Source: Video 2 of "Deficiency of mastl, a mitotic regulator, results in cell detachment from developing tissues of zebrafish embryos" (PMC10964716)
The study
The authors study zebrafish embryos homozygous for the mastl kt441b mutation, which affects a kinase involved in mitosis, and compare them with siblings. They focus on the chordo-neural hinge (CNH), the tailbud primordium of axial tissues.

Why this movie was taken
It is one of the live recordings used to follow individual CNH cells. The file has no caption; from the file order it is probably a mastl kt441b homozygote, but a sibling cannot be excluded. Green is Kaede driven by the foxa2 promoter, marking CNH and axial cells. Magenta is Histone H2A-mCherry, marking nuclei and chromosomes in only some cells (mRNA injected into one blastomere). The layout appears to be three orthogonal views of one confocal stack; crosshairs show the shared position, presumably the followed cell. An inset embryo drawing has an orange box around the imaged region. Per the methods, imaging started around the 6- to 8-somite stage, with stacks every 3-4 min for 3-4 h. No clock or scale bar is visible in the frames supplied.

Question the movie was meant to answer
How do the followed cell's chromosomes and its position relative to the green tissue behave over time?

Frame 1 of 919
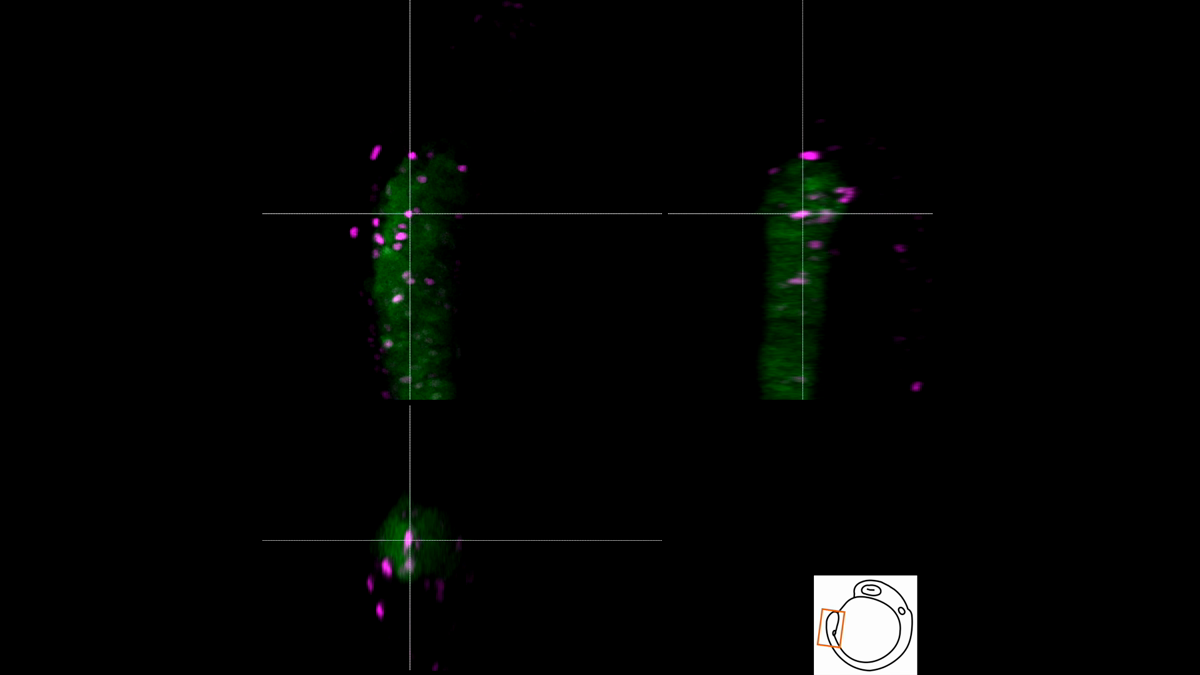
The chordo-neural hinge (CNH) sits where the notochord and the floor of the neural tube meet in the tailbud. Its progenitors divide and leave descendants in the notochord, floor plate and hypochord as the body extends. In these frames the foxa2-driven Kaede marks a continuous rod of axial tissue ending in a rounded tip, most likely the tailbud end with the CNH, while the cut-off end probably leads toward the trunk.

Mastl is known from other work to restrain the phosphatase PP2A-B55, so that CDK1 substrates stay phosphorylated through mitosis; without it, cells may leave mitosis too early or segregate chromosomes badly. The recording can test whether a CNH cell divides cleanly and whether it, or its daughters, stays in the axial tissue. The genotype is unconfirmed.

The followed cell now lies within the Kaede-positive tissue near its tip, since its H2A-mCherry nucleus falls inside the rod in all three views. Its chromatin forms one compact, bright mass, with no separated chromosome sets or fragments resolved. That could mean condensation, but inheriting more injected mRNA would also brighten it, and its length in depth is probably optical blur. Other labelled nuclei lie within and outside the rod, as mosaic labelling predicts.

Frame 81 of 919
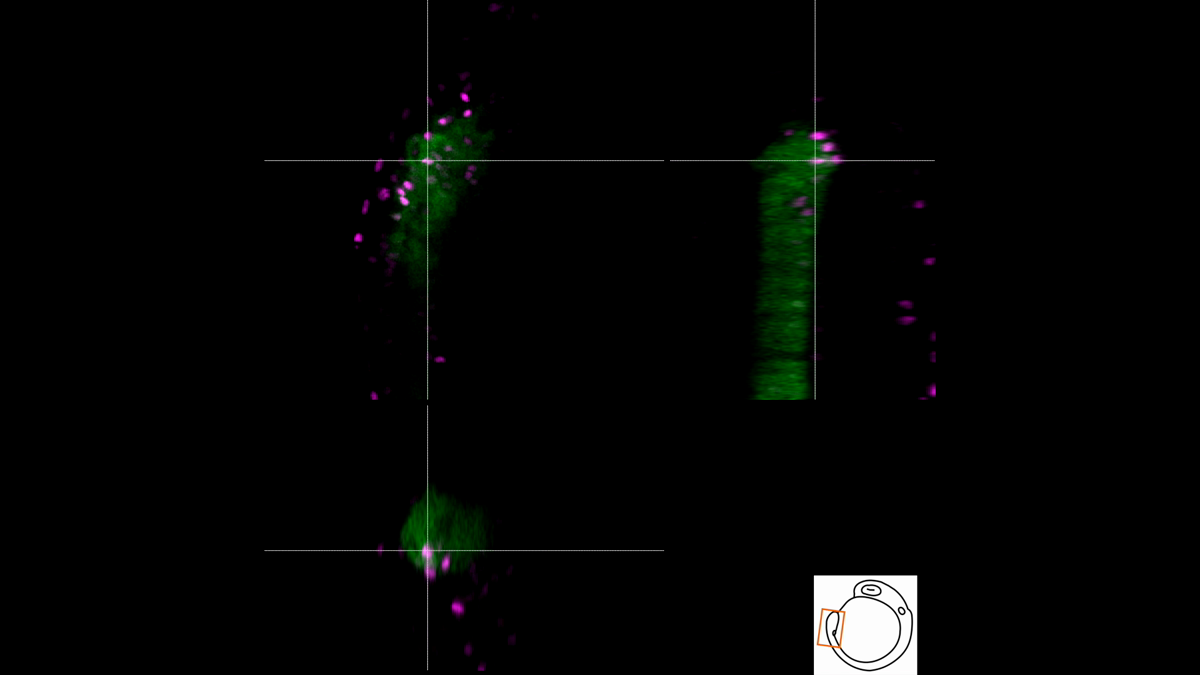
The CNH cell most likely divides in this interval, and the recording then follows one daughter. At frames 51–60 its single H2A-mCherry mass is replaced by two chromatin sets, with the marked point in the gap between them. From 61 the mark sits on the set nearer the tailbud tip. A companion recording of the same embryo has identical tracking up to this point, then follows a second nucleus from the site of the other set, so the two are best read as sisters. A labelled neighbour lay close to that tipward side at 21–40, so it could contribute to one set.

Segregation may be uneven: the tipward set is broad and patchy with a small side piece, and the other set is two-lobed. Lagging chromatin would look like this, but so would normal late-mitotic chromatin cut obliquely by one optical section.

The followed daughter then shifts within the CNH, from mid-rod in depth to near one Kaede-positive face and closer to the tip, and its chromatin compacts into a short bar. It is still associated with foxa2-expressing tissue. The rod seems to vanish behind it only because the plane now grazes the rod's surface. Repositioning after division, neighbour rearrangement and tissue bending could all contribute.

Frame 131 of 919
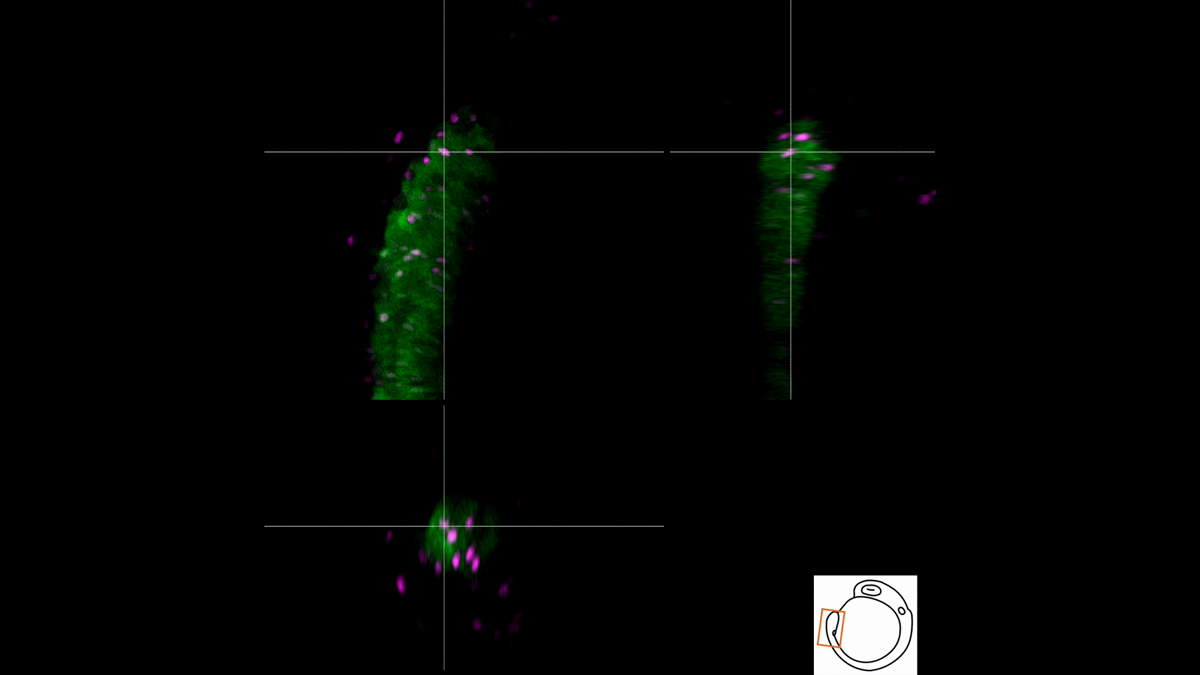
The followed daughter stays in the CNH instead of leaving it. Its H2A-mCherry nucleus returns from the Kaede-positive margin to the interior of the rod, at a similar distance from the tip. Most of this shift occurs in the middle of the interval, so the earlier outward move was not a steady exit. Local cell mixing probably contributes, but tissue tilt or a tracking switch to a close neighbour could mimic so quick a return.

The nucleus briefly looks rounder and patchier, then forms a short, bright bar across the rod. A metaphase plate is unlikely only a few stacks after the probable division at 51–60; a flattened early interphase nucleus or two overlapping nuclei fit better. No new chromosome sets separate.

Further from the tip, the foxa2-expressing tissue shows faint transverse striping, and several labelled nuclei lie crosswise. This fits notochord cells stacking like coins, which in other zebrafish work follows intercalation behind the CNH.

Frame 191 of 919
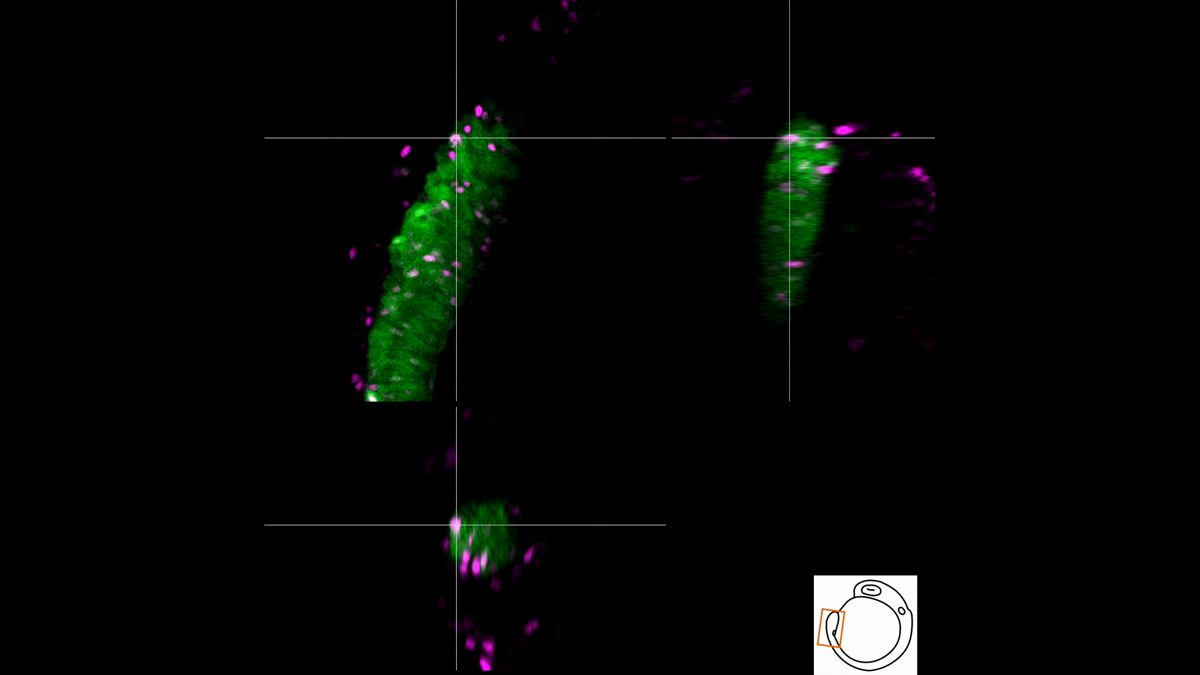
The followed cell moves back to the surface of the CNH, so its return to the interior was brief. Its H2A-mCherry nucleus reaches the rod's margin in depth in the first half of the interval and stays there for a while. It then ends at the lateral margin in cross-section, still close to the tip and touching Kaede-positive tissue. This path around the periphery fits local cell rearrangement, but the rod also leans further over, and rolling of the tissue could contribute. It shows no exit from the axial domain.

The bar-shaped chromatin does not split again. It becomes elongated along the axis, compact, two-lobed, and finally round and patchy. A labelled nucleus ends just behind it, but the probable sister followed in the companion recording lies well lateral and trunkward by then, so this is more likely a neighbour. Both probable daughters of the division at 51–60 have thus reached the edge of the rod or gone beyond it.

Trunkward, transverse striping of the foxa2-expressing tissue is clearer by the end, supporting notochord cell stacking, although the earlier dimness partly reflects a plane grazing the rod.

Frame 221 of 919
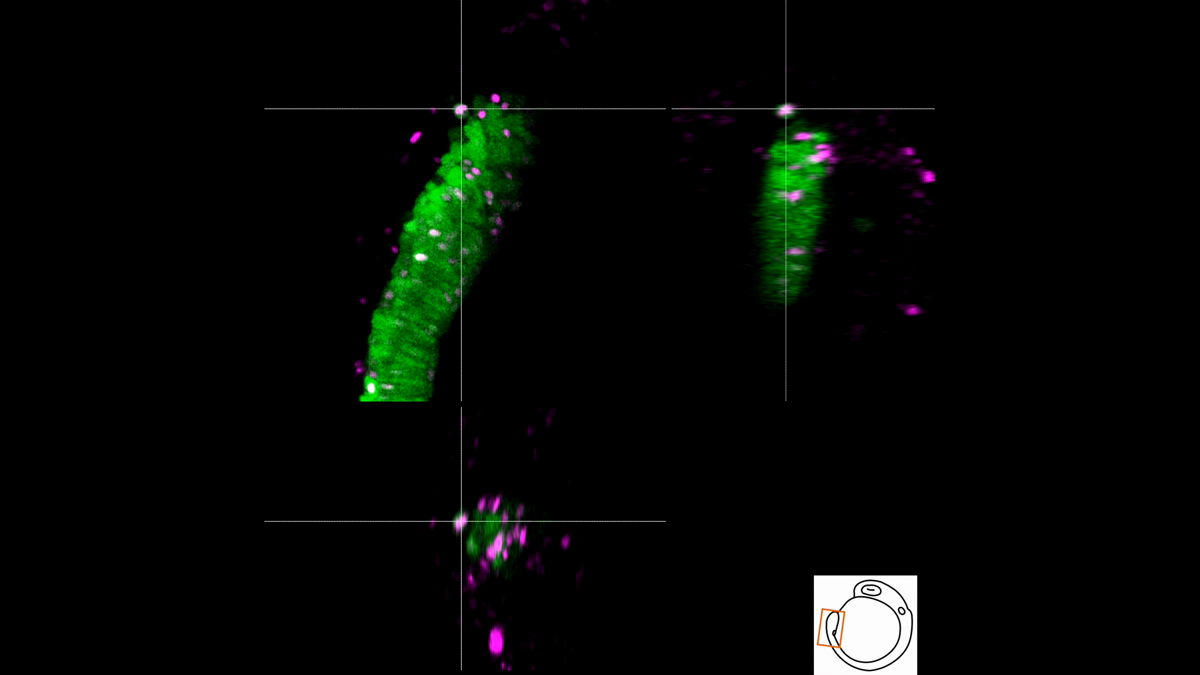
The followed cell is now separating from the compact CNH, so its move to the periphery looks in retrospect like the start of an exit rather than simple mixing within the rod. Its H2A-mCherry nucleus first sits on the lateral margin, then protrudes, and by the end lies just outside the main Kaede-positive tissue in all three views. A thin rim of Kaede around the nucleus suggests that it is a foxa2-lineage cell that has kept its label, although a fine contact with the rod could be unresolved.

The cell also moves toward the tailbud end faster than labelled neighbours in the tip, so tail extension alone cannot explain its displacement. It may be migrating actively or being squeezed out by weakened adhesion or crowding.

A labelled nucleus just behind probably drops progressively farther back and deeper, staying within the rod, so it behaves as a neighbour left behind. The followed chromatin stays compact and slightly lobed; early death is possible, but neither separating chromosomes nor clear fragmentation is seen.

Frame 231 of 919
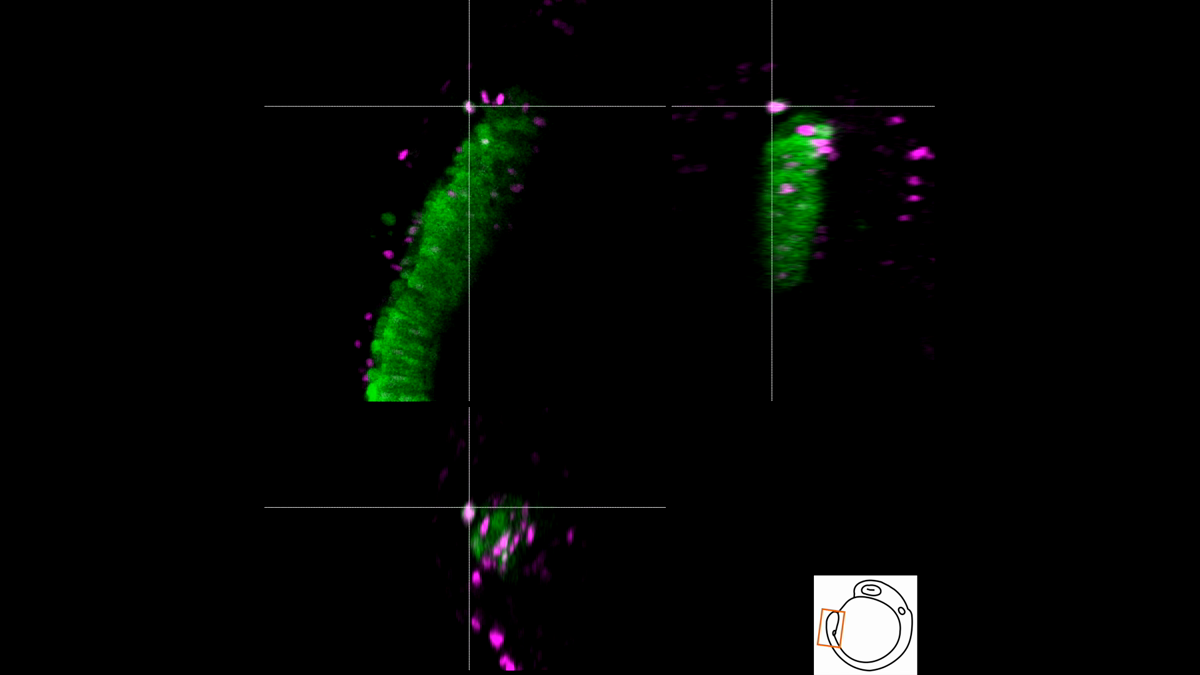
The followed cell remains outside the compact CNH, but it is moving around the rod's surface rather than farther away. Its H2A-mCherry nucleus shifts in depth toward one face of the rod and stays just beyond the lateral margin. It gains little ground toward the tailbud end, and the Kaede-positive tip closes part of the gap in the side view. The burst that outpaced its neighbours has therefore slowed, and the cell could still be tethered or could rejoin. The Kaede rim is now thinner and the chromatin smaller and slightly elongated. That could mean shrinkage, but reorientation or focus would look similar, and no chromosome sets separate.

Beside the rod, farther trunkward, the new plane shows a round Kaede-positive body without H2A-mCherry and a few tiny specks. It may be another cell that left the axis, a dying cell, or foxa2-expressing endoderm; its origin was not seen. The same plane reveals rounded cells lining that margin, probably floor plate or hypochord, beside transversely striped notochord.

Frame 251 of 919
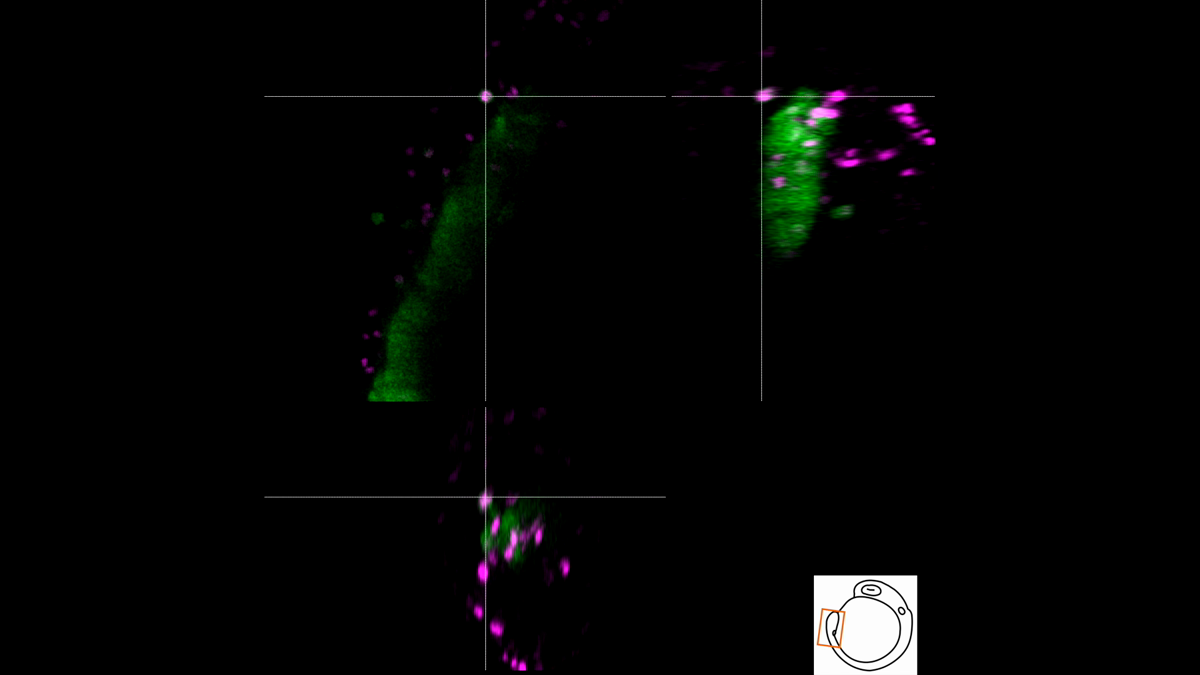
The followed cell moves farther out from one face of the CNH while being carried sideways with it. Most of its sideways shift is shared: labelled CNH neighbours keep nearly the same spacing from its H2A-mCherry nucleus, and the rod moves the same way. What is the cell's own is a step outward in depth late in the interval, which the rod does not share. The side view now shows the Kaede-positive tip almost level with the cell, partly because this section passes through more of the rod. The rod looks dim only because the plane now grazes its face.

The nucleus is round and compact with a thin Kaede rim, so its earlier small, elongated look was probably orientation or focus rather than progressive shrinkage. No chromosomes separate.

The round Kaede-positive body remains lateral to the rod, and a second patch lies beyond the opposite face, overlapping weak H2A-mCherry. These could be other displaced axial cells or foxa2-expressing endoderm; their departure was not seen.

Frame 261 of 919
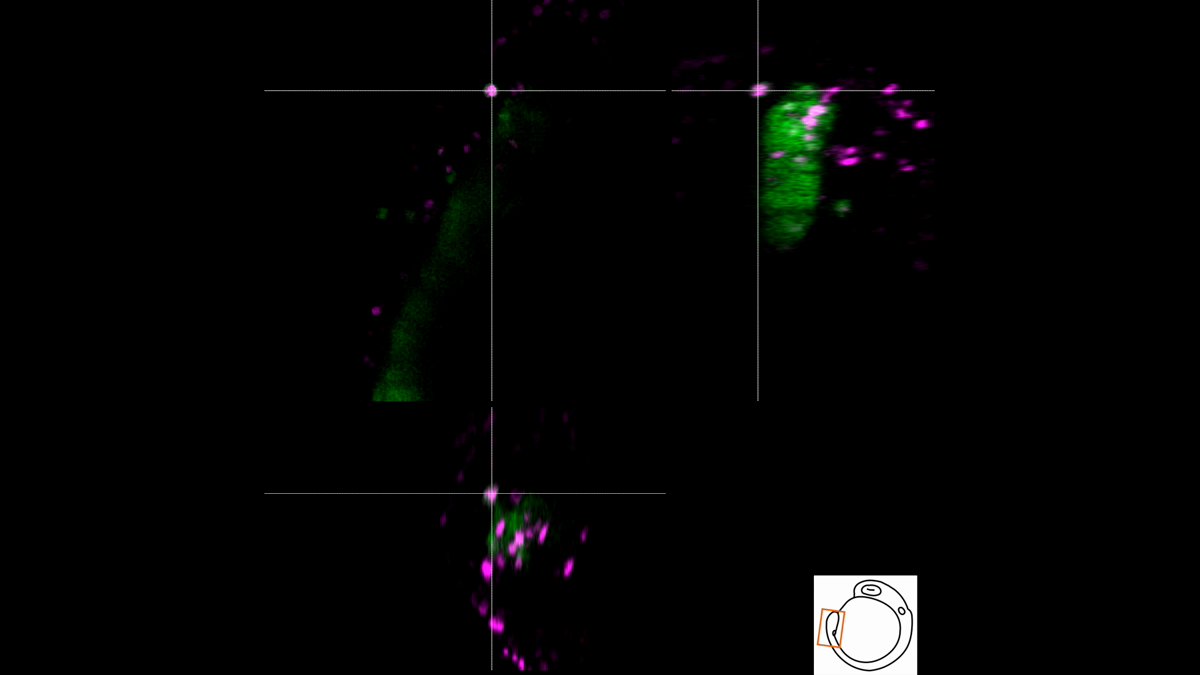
The followed cell is now carried mostly along with the extending tailbud, so its independent slide around the CNH has slowed. Its H2A-mCherry nucleus and the Kaede-positive tip advance by about the same amount, and labelled CNH neighbours make most of the same sideways shift. What remains its own is a slight move outward in depth: the side view now shows a thin gap between its nucleus and the rod's face. It stays level with the tip without rejoining the rod, and a thin unlabelled neighbour or a fine tether could lie in that gap.

The chromatin remains one compact, bright mass with some Kaede around it. No chromosome sets or fragments separate, so neither division nor death is supported.

The Kaede-positive bodies beside the rod and beyond its opposite face also persist and travel with the tissue. This suggests passive carriage rather than active migration, whether they are displaced axial cells or foxa2-expressing endoderm. The rod's apparent break near the tip reflects the shallower plane, as the side view shows continuous tissue.

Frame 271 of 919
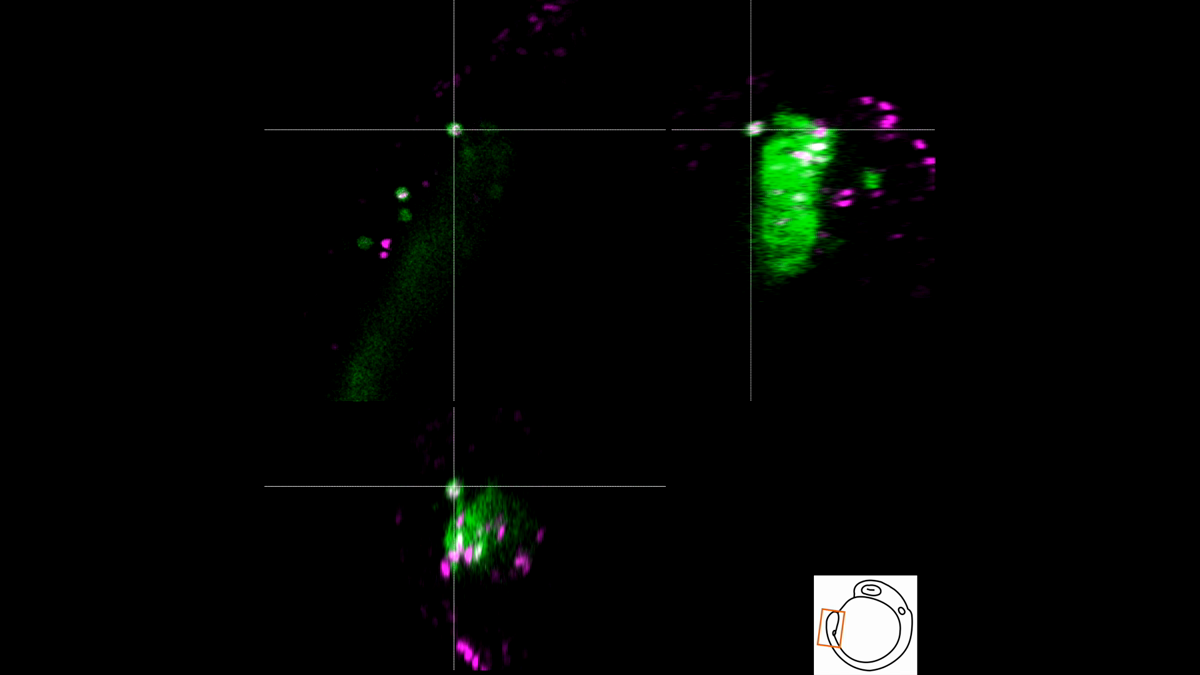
The followed cell stays outside the CNH and is not migrating trunkward. It shifts by nearly the same amount as the rod and surrounding nuclei, so the embryo probably moved or was reframed. Relative to the rod, its H2A-mCherry nucleus remains separated from the face by a thin gap. The Kaede-positive tip now reaches farther past it, so the cell may be falling behind as the axis extends. A different section and brighter Kaede signal could exaggerate this lag.

Its Kaede rim is clearer all round, supporting a rounded foxa2-lineage cell. Because Kaede also brightens in the rod, this need not mean more foxa2 promoter activity. The chromatin remains a single mass, without separating sets or fragments.

The cell has company: several round Kaede-positive cells lie beside the rod. The one clearly containing an H2A-mCherry nucleus matches the cell followed in the companion recording, its probable sister, which left the rod laterally before this one did. Both products of the division at 51–60 are therefore displaced from the CNH. The other Kaede-positive cells could be further CNH cells or foxa2-expressing endoderm. The close pair of labelled nuclei nearby seems to match two earlier, fainter nuclei, so it is not evidence of a new division.

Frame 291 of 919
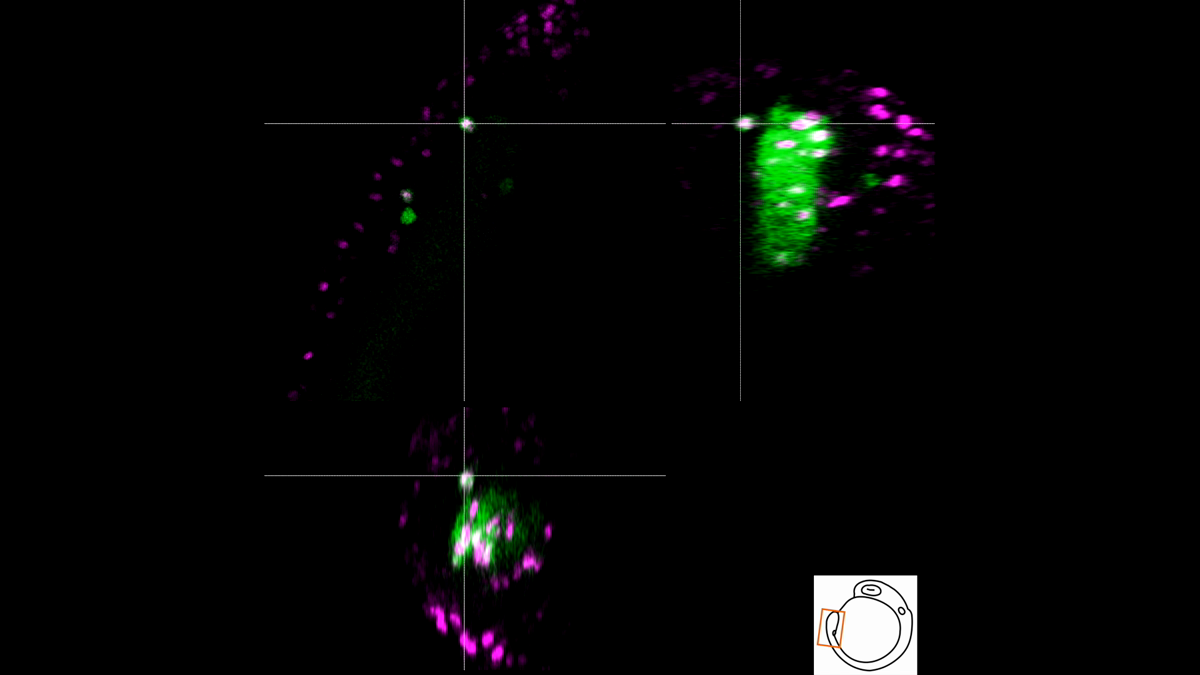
The followed cell stays detached from the CNH while remaining inside the tailbud, so it looks displaced rather than shed. In the side view, the dark gap between its H2A-mCherry nucleus and the rod's face narrows at mid-interval, then reopens to about its earlier width as the nucleus steps outward. Separation is therefore fluctuating rather than progressive. The Kaede-positive tip reaches only slightly farther past the cell. Its sideways shift is small and largely shared with the surrounding tissue, which suggests passive carriage; a faint outer margin of the rod makes the gap hard to judge.

A row of labelled nuclei now lines the tail's outer edge, and others form an arc in cross-section. These are probably surface epithelium, which places the cell between axis and skin, likely among unlabelled tailbud mesoderm.

The chromatin stays one compact mass, with less visible Kaede rim. Because H2A-mCherry brightens in many nuclei late on, this is not evidence of condensation. The displaced Kaede-positive cells trunkward, including the probable sister, drop farther behind it; one lacking H2A-mCherry looks lobed, possibly blebbing or dying, but the shifted plane could explain this.

